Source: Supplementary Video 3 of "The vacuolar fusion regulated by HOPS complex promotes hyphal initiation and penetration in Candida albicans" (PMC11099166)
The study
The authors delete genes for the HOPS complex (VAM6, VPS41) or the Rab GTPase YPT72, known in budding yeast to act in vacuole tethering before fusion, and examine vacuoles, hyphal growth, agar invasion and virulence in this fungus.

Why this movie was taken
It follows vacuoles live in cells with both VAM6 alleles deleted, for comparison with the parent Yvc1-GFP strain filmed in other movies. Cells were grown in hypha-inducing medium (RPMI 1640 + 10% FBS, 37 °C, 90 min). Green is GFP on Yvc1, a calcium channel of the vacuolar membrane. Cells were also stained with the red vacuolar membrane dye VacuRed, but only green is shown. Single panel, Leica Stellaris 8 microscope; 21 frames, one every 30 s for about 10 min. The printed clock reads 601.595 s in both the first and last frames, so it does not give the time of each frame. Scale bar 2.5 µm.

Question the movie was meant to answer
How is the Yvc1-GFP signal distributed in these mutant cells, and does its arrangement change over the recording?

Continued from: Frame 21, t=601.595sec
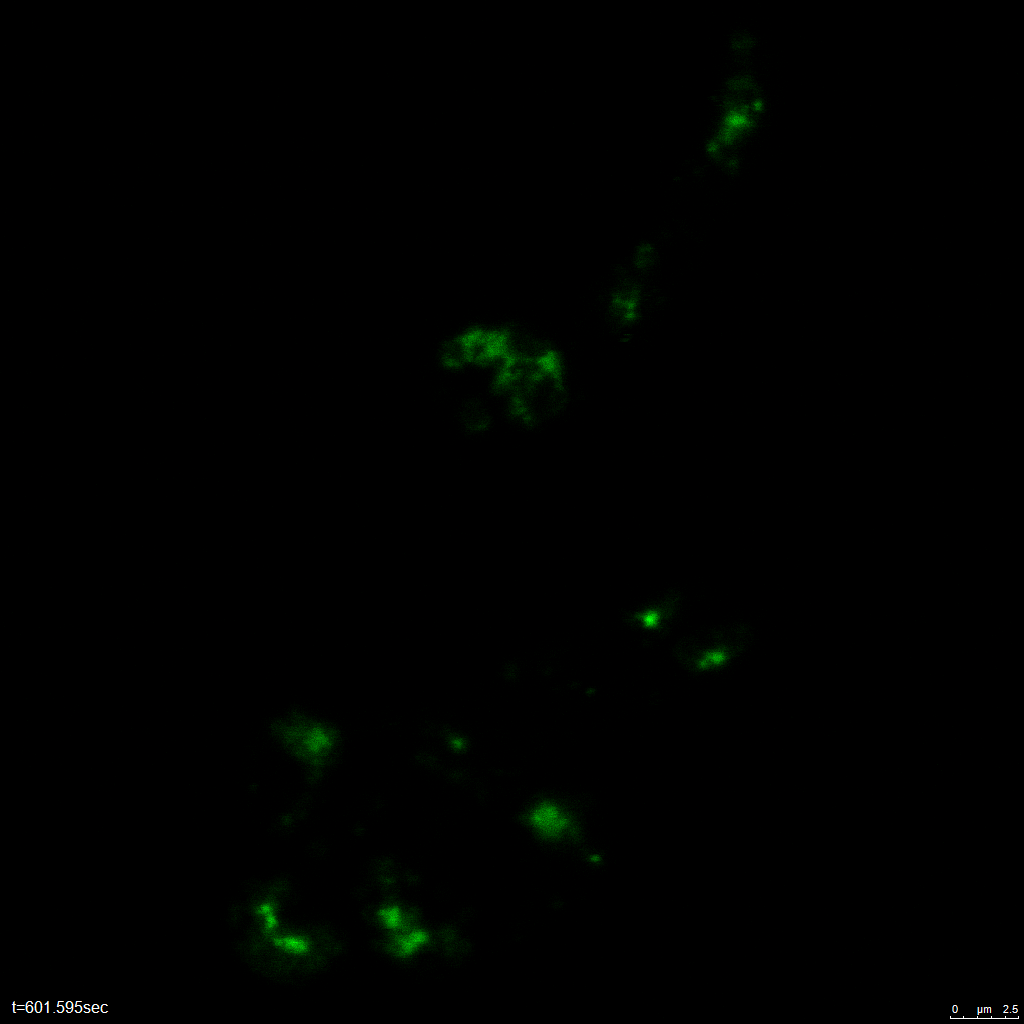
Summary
Vacuoles store ions, including calcium released through Yvc1, and balance size and number through fission and fusion. In budding yeast, HOPS tethers vacuoles before SNAREs fuse them; these *C. albicans* cells lack the HOPS subunit Vam6. At the start (clock misprinted, effectively zero), Yvc1 lies in lobed clusters and puncta rather than large smooth rings. In the rounded mother cell, the lobes and their small gaps, probably lumens, last from the first frame to the end. Along its hypha, membranes rearrange more. A side punctum closes on the subapical patch by 90 s, and a curved band around a darker centre is seen there from 150 s onward with the punctum on its rim, probably one small vacuole. Dim Yvc1 signal moves nearly 1 µm to lie within about 1 µm of the tip by 271 s. Near the base, a ring about 1 µm across at 451 s has broken into dots by the end, and a bridge between two patches at 421 s does not last. No lasting merger or split is visible. The whole field drifts about 0.34 µm; this accounts for nearly all net movement of the lone punctum, but hides a real shift of about 0.5 µm, away from the tip, by the subapical punctum.

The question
Yvc1-GFP is divided among clumps, bent bands and isolated puncta, and this arrangement is essentially kept for ten minutes, with only local reshaping. The movie answers the question of distribution clearly: the opening, 180 s and final frames show the same fragmented pattern. It answers the question of change partly, because 30 s sampling of what is probably one plane can miss brief or out-of-focus fusion. In the parent movie, mother cells hold smooth vacuoles about 2–3 µm across, and one adjoining pair loses its partition, beginning at about 90 s and ending as a single large ring. Small packed compartments also occur near parent hyphal tips, so the contrast is strongest in mother cells. The pattern fits impaired fusion, but cannot show that tethering is the failed step. Vam6 also supports vacuole–mitochondrion contacts in this fungus (PMC7835768), so an indirect effect remains possible.

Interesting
1. A faint Yvc1 outline about 1 µm across in the mother cell carries no detectable VacuRed in the companion movie and encloses a refractile body. It could be a chemically distinct vacuole, or membrane around a lipid droplet or other inclusion. High confidence in the mismatch, low in identity; test with a neutral-lipid dye, a lumenal vacuole marker and photobleaching.

2. In another mother cell, two bright segments meet at an angle within diffuse signal and persist for ten minutes. In the parent, the brightest Yvc1 lies in flat plates between adjoining vacuoles, and docked yeast vacuoles form flattened boundary discs (PMC11530833). The mutant's segments may be similar contacts that survive without Vam6, or folded membrane. Low confidence; electron tomography and a contact-site reporter would discriminate.

3. Hyphal patches reshape more than mother-cell lobes although the three visible hyphal tips advance by less than 0.1 µm in ten minutes. The two basal patches are about 1.3–1.4 µm apart in the first two minutes and then fluctuate between 1.5 and 1.9 µm. Tip growth is therefore an unlikely cause; cytoskeletal transport or looser packing could explain it. Moderate confidence in the difference, low in its cause; test with 3D tracking and actin or microtubule inhibitors in mutant and parent.

